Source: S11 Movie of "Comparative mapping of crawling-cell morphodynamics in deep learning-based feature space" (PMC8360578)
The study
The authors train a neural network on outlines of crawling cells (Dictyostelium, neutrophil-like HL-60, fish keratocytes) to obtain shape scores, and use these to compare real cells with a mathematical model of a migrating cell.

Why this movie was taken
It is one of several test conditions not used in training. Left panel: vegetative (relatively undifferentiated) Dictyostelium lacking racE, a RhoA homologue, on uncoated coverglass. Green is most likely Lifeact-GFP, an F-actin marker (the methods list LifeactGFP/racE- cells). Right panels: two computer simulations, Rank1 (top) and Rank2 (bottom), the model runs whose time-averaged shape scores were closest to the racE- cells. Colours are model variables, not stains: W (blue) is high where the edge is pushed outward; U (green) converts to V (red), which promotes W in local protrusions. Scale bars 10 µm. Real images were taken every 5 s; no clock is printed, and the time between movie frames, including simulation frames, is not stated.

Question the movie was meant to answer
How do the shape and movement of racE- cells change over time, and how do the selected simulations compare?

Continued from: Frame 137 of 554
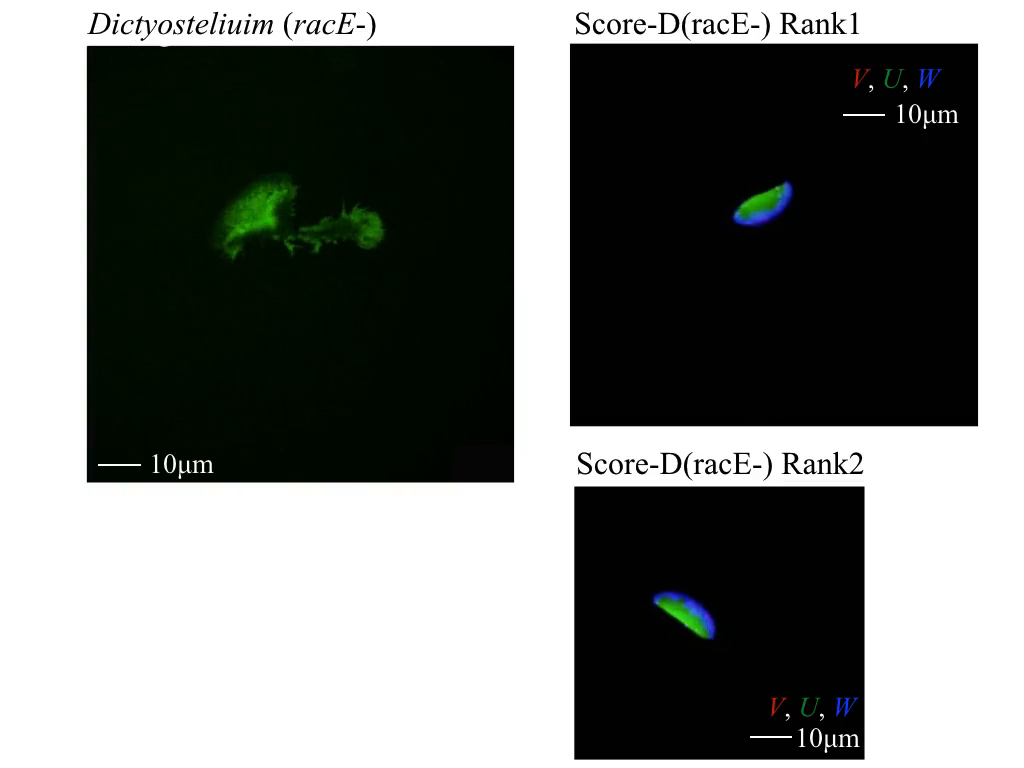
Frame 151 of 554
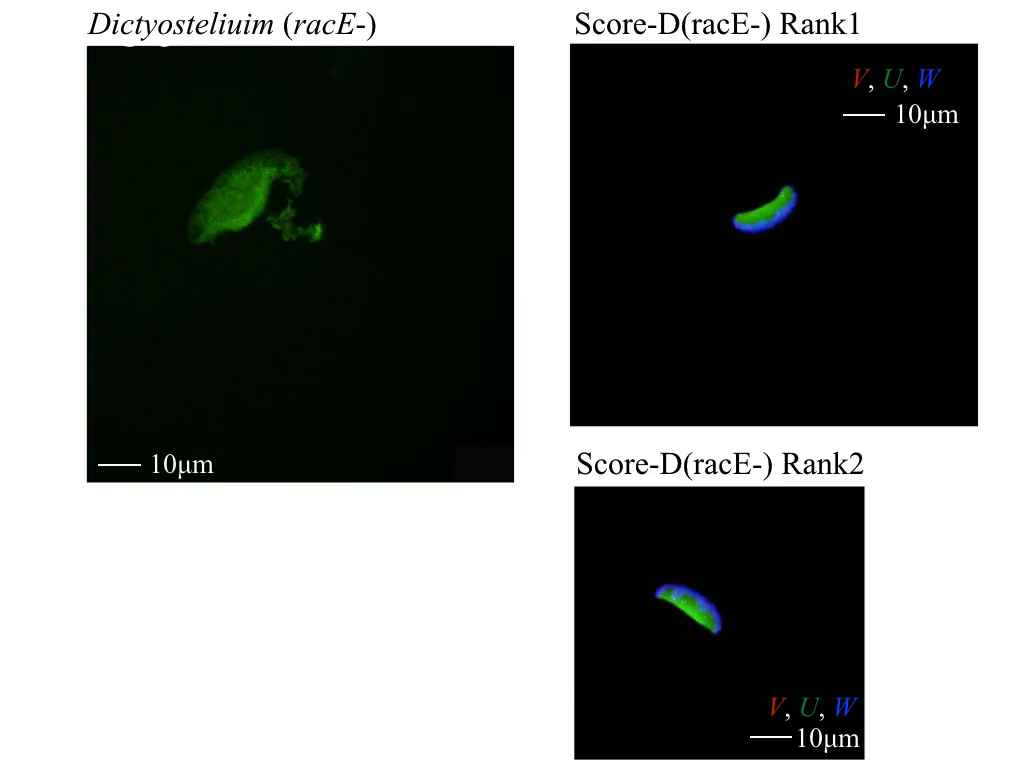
The racE- cell resolves its split by letting one front win, with the smaller lobe collapsing back toward the larger one. Its tip retreats about 15 µm, slowly at first, fastest mid-interval and then more gently. Lifeact concentrates at the shrinking end, as in earlier withdrawn tails, which fits cortical contraction. A faint, beaded F-actin strand links the lobes for most of the collapse. From about a quarter of the way through, the smaller lobe loses close to half its area while the larger one gains slightly more, so the cell's total spread area hardly changes. This fits cytoplasm returning through the strand better than an isolated fragment rounding up off the glass, although fresh spreading by the larger lobe could contribute. I therefore read the last interval as attempted, not completed, cytofission.

The larger lobe advances about 6 µm and lengthens from roughly 27 to 32 µm, perhaps filled by the returning material. Its upper end curls back, and a beaded, spiky chain lies between it and the remnant, probably a residual tether.

Rank1 thins into a more curved crescent behind continuous W, while Rank2's front stays unified and its rear hollows slightly; neither follows the real cell's split-and-recovery.

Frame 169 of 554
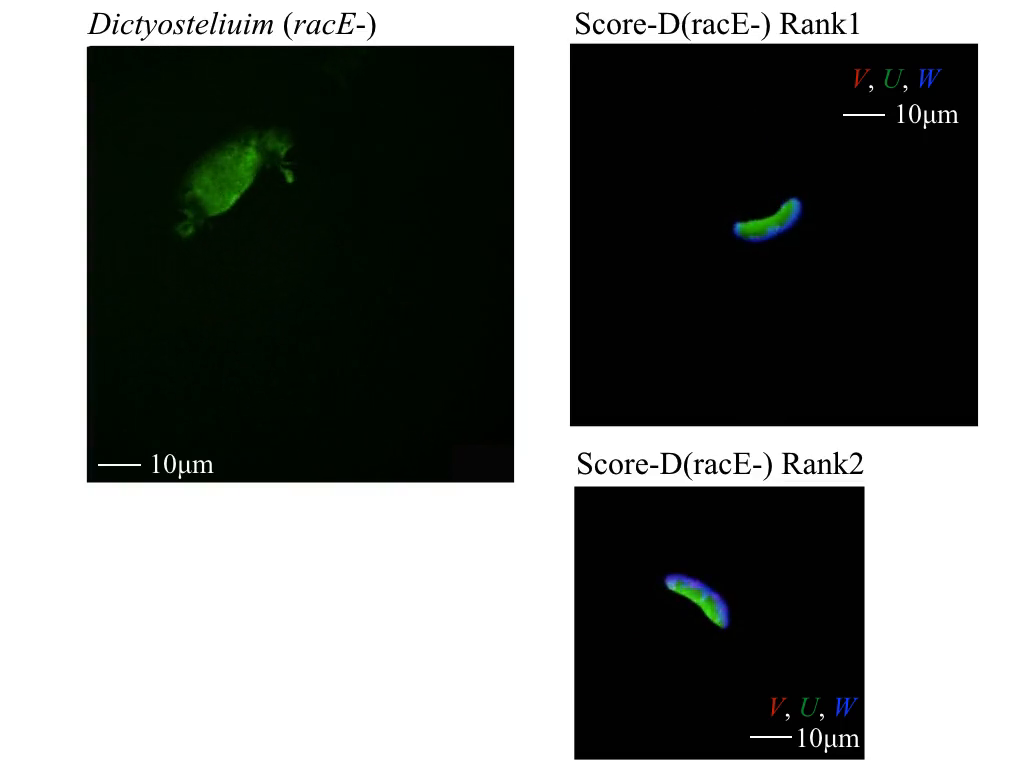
The racE- cell completes its recovery by drawing the losing lobe's remnant into its rear, then begins to give up protrusion at both ends of the crescent. The remnant moves steadily closer, shrinks against the body's rear edge and is gone by about two-thirds of the interval. Its reunion with the body supports attempted rather than completed cytofission, with the beaded chain as a working tether.

The body advances about 5 µm on the same heading behind a dim leading margin, so protrusion now lies mainly along its middle. The two ends lag, lose their smooth outlines and narrow into spiky tufts. Lifeact strengthens along the rear border, by roughly a fifth relative to the body's middle, while the body itself does not brighten. That pattern favours a contracting rear cortex over cytoplasm simply crowding into the body, although a locally thicker rear edge could look the same.

Rank1 stays a crescent, its W front wrapping both ends and its small rear bump fading. Rank2 curves further and develops a rear notch with weak W beside it, but neither loses protrusion at its ends as the real cell does.

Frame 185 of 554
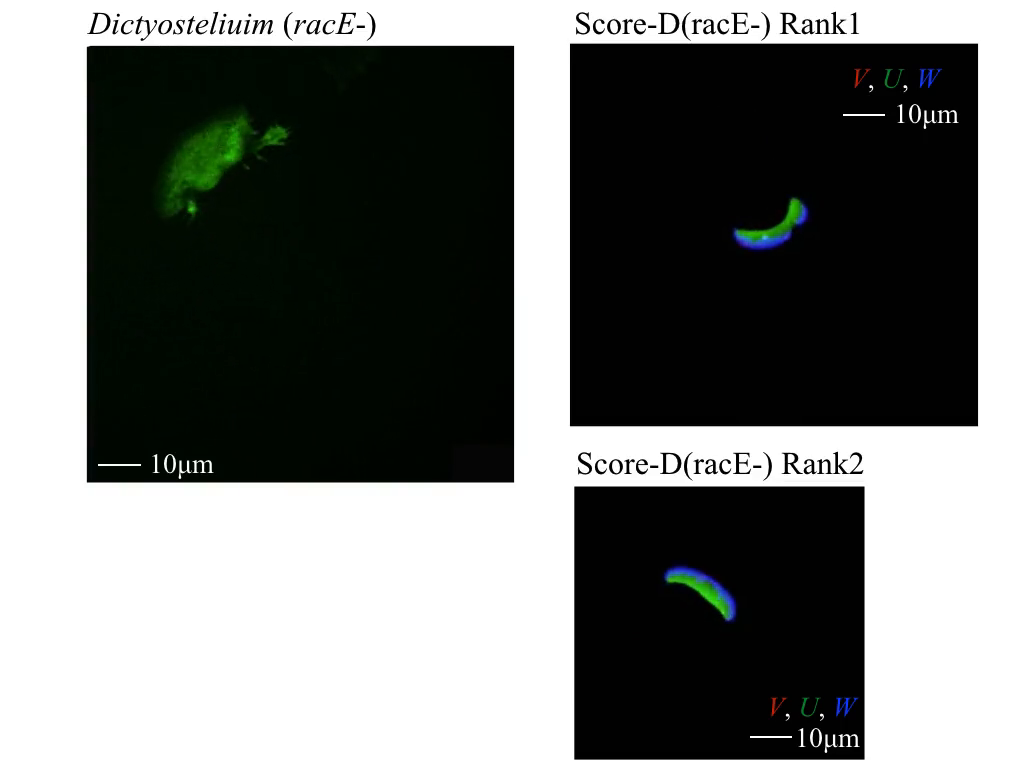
The racE- cell rebuilds a broad front beside its withdrawing lower end, leaving both tufts trailing on the rear side. Its body moves about 5–6 µm on the same heading, and a dim margin pushes past the lower tuft, curving around it and isolating it in a bay. The lower end's loss of protrusion was therefore only local and temporary, not a lasting retreat.

The upper tuft moves only about 2 µm. Its hanging spike is drawn in early, then the body pulls away and stretches its base into a thin, spiky stalk, as expected if adhesions hold the tuft. The lower tuft compacts into a small F-actin-rich knot. Lifeact forms bright patches along the rear, but the whole body also brightens by about a tenth, so renewed rear contraction is only one reading; a thicker or better-focused cell would brighten throughout.

Rank1's W front divides late: a W-poor notch opens between two W-lined bulges, without clear V, so one may soon pull away. Rank2 loses its rear notch and becomes a smooth crescent behind continuous W.

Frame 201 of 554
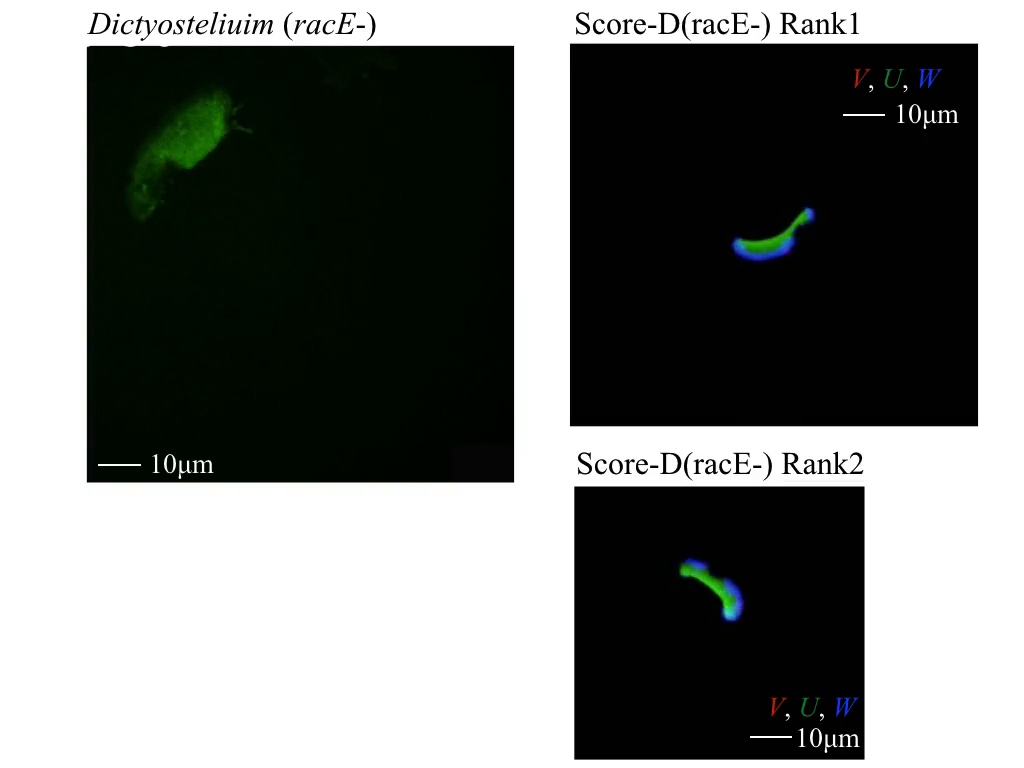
The racE- cell clears both trailing tufts while its front keeps advancing about 6 µm, lengthening the crescent from roughly 30 to 36 µm. The lower F-actin-rich knot goes first, loosening into a thin strand linked to the body and then disappearing as its actin disperses or is drawn in. The upper tuft thins while staying nearly in place, then its tip jumps about 6 µm inward in one short step, fitting adhesion release followed by recoil. Two fine strands remain, probably retraction fibres. Lifeact's bright rear patches fade once the tufts are gone, but the whole cell dims by about a fifth over the same interval, front included. This fade therefore cannot be tied to withdrawal; bleaching, focus or lower F-actin throughout would also produce it. The lower arm reaches onward around a widening bay but stays dim and speckled, so it is probably thin, with most cytoplasm in the upper body.

Rank1's smaller bulge loses W except at its tip and dwindles to a knob on a thinning neck, still attached. Rank2's W front now splits too, and the W-poor stretch lags into a notch without evident V.

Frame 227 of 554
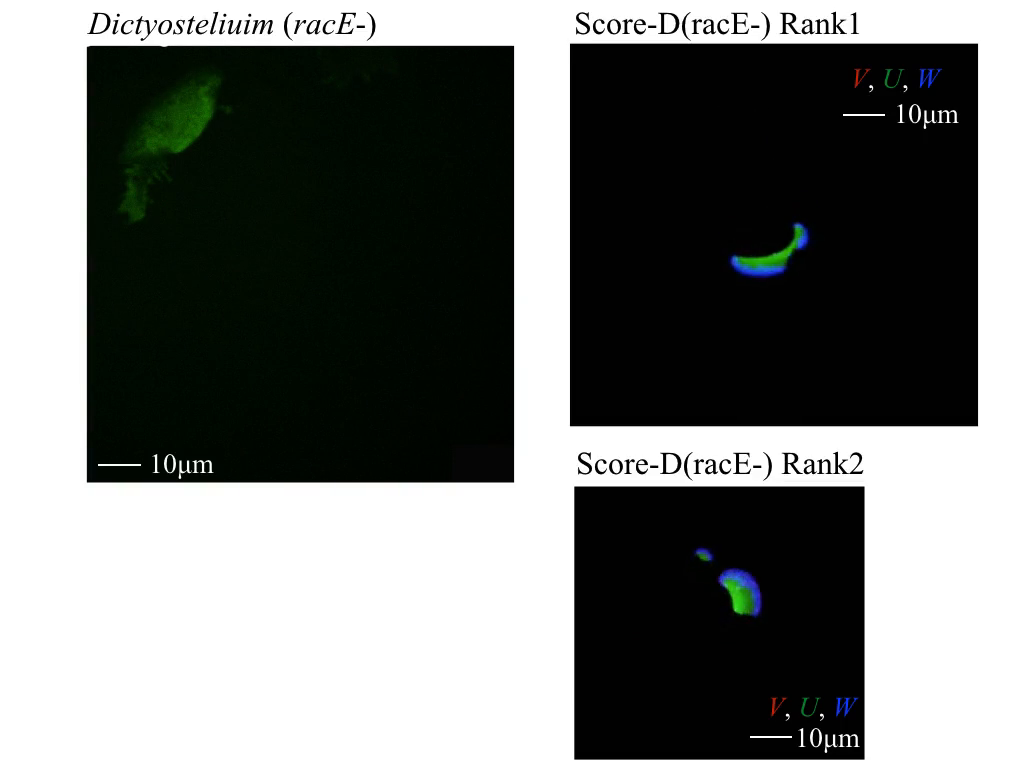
The racE- cell abandons its lower arm and gathers into a compact, oval body about 30 µm long, which advances about 4–5 µm on the same heading. All of this happens in the first half of the interval: nothing changes from about frame 212, when the recording probably ends and its last image is held. The arm's tip barely moves and its smooth outline breaks into spikes, so the onward reach seen at frame 201 did not last. As the body pulls away, the thin region between them dims to a gap crossed by fine, parallel spikes, fitting retraction fibres and membrane stretched between a moving body and an adherent lobe. Faint F-actin still links the two, so this is not clear separation; the earlier split, which ended in recovery, suggests the lobe might have been reeled in. On the upper flank, the strands shorten to a small nub.

Both simulations break where W was missing. Rank1's knob detaches and vanishes, then W extends the survivor's end into a new bulge behind a fresh W-poor notch. Rank2's neck thins and snaps slightly later; its fragment shrinks while the survivor thickens, as in its first break. With V inconspicuous, loss of W between fronts appears enough to cut these model cells.

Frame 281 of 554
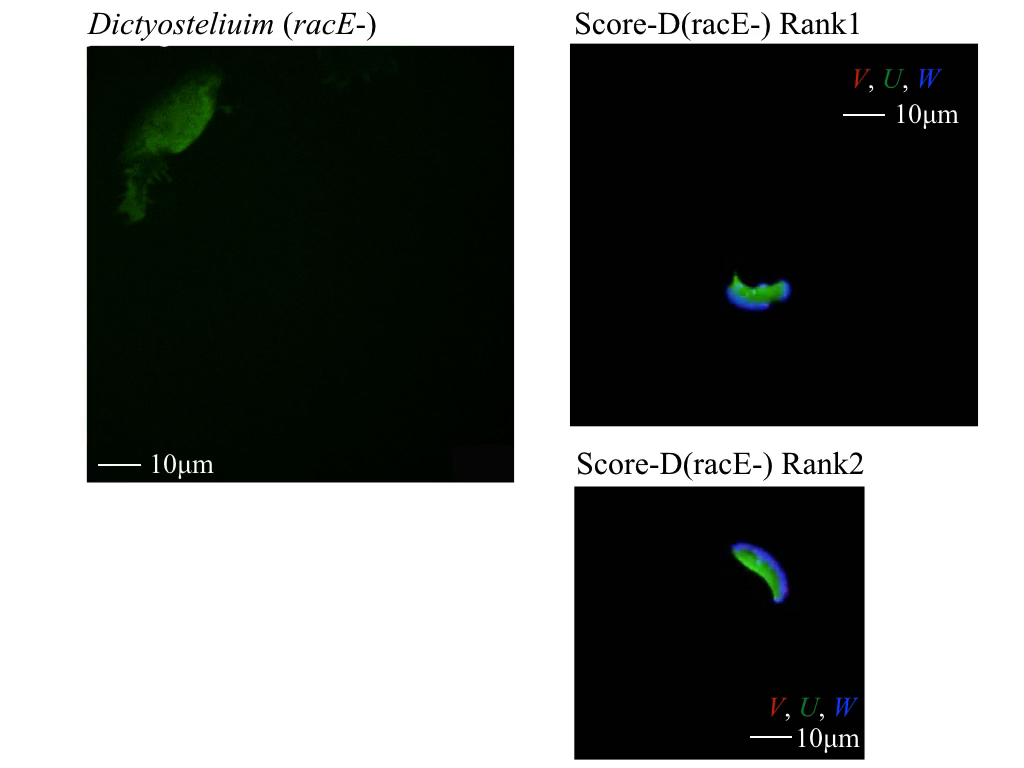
The racE- cell shows no change down to its finest spikes, and the image has been fixed since about frame 212 after renewing steadily every few frames until then. Its recording has therefore ended with the last image held, rather than the cell having stalled. Whether it reels in the adherent lobe or tears free of it stays unknown.

The simulations run on and show how W placement decides which part of a model cell survives. Rank1's W-poor neck thins and snaps, and its fragment keeps W only at one tip before vanishing. W then pushes the survivor's opposite end into a rearward-curling lobe. That lobe loses its W and shrinks to a spike, much as the real cell withdraws an arm that stops protruding, while a step and a small rear W patch appear beside the main front. Rank2's fragment vanishes early. Its survivor briefly curls a W-lined end, loses W there, and lengthens into a smooth crescent behind continuous W. V remains inconspicuous, so redistribution of W still accounts for these changes.

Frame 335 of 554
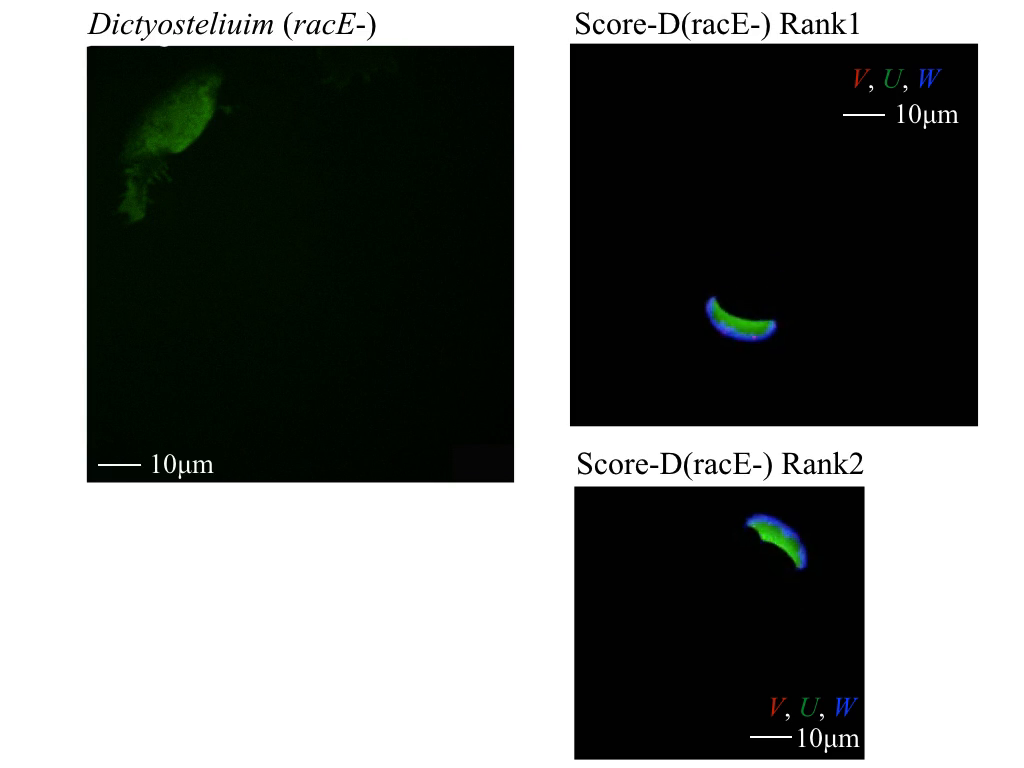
Both model cells go through another cycle of splitting their front, losing the weaker part and rebuilding, and again W marks where the cell gives way. In Rank1, the rear spike disappears first. The step noted at frame 281 then becomes a W-poor neck between the main front and a small W-tipped end, which lags until only a thread joins them. The thread snaps about halfway through the interval, and the fragment shrinks away within about ten frames. In Rank2, the once continuous W band breaks near its lower end, and that stretch thins and snaps at almost the same time. Its fragment loses its W first and vanishes sooner still, as expected if W at a fragment's edge resists its shrinkage.

The survivors are briefly compact, then lengthen again as W spreads along their convex edges, consistent with the model holding its total area. Rank2 keeps an uneven rear. V remains inconspicuous where the necks form, so it gives no sign of triggering these splits.

The racE- image is still held, so it adds nothing about the adherent lobe's fate.

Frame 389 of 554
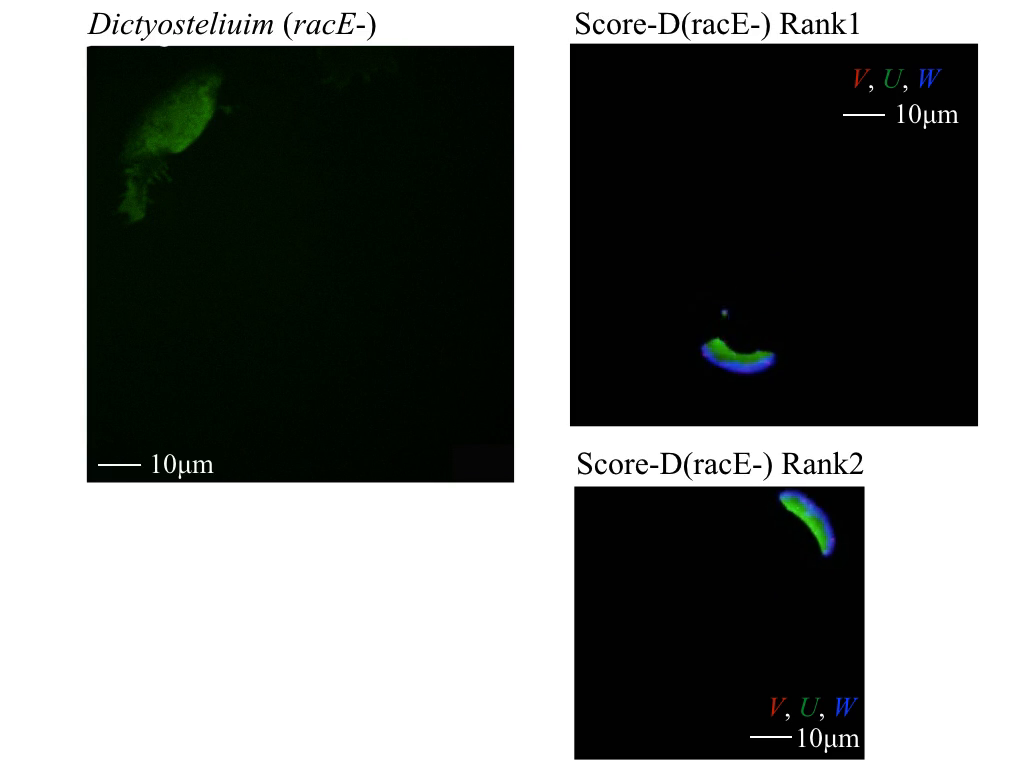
Rank1 sheds another end of its front. The W band interrupts near one end, leaving a small W-tipped knob beside a W-poor notch. W leaves the tip briefly and then returns, while the knob stays almost in place as the main front advances about 8 µm. The connection is drawn into a stalk, pinches to a thread and snaps, and the fragment shrinks to a W-rich dot. W at the tip probably pushes against retraction but cannot sustain so small a piece, while the survivor keeps a stump at its rear. The racE- cell also stretched lagging ends into stalks, but usually recovered them.

Rank2 stays whole behind continuous W: its uneven rear smooths, and a small rear notch opens near its lower end and quickly closes. A lasting gap in the W front thus seems to matter more than rear irregularity. V remains inconspicuous, and the racE- image is still held.

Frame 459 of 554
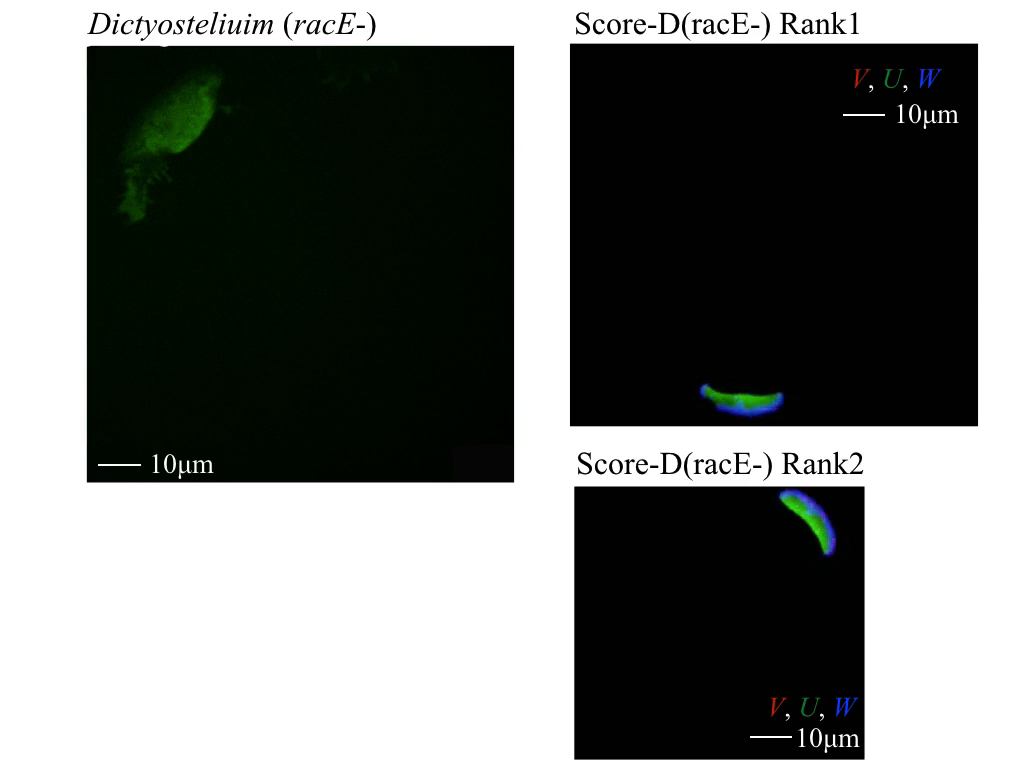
Rank1 now repairs gaps in its front instead of losing the piece beyond them, staying whole while it advances about 10 µm. The old fragment vanishes, and the rear stump is taken into the end of the crescent, where a step with a small W-tipped end forms early and then smooths out. A second notch opens nearer the middle, between two W-lined bulges, and also fills as W rejoins across it. This fits the idea that only a lasting W gap cuts the model cell: W probably spreads back from both sides before the lagging edge narrows into a neck. By the end, a third W-poor step isolates a small W-tipped end on the same side, so another break is possible. V remains inconspicuous throughout, giving no sign that it drives either the gaps or their repair.

Rank2 does not change at all, so its run has probably ended with the last image held, like the racE- recording. Neither adds evidence here.

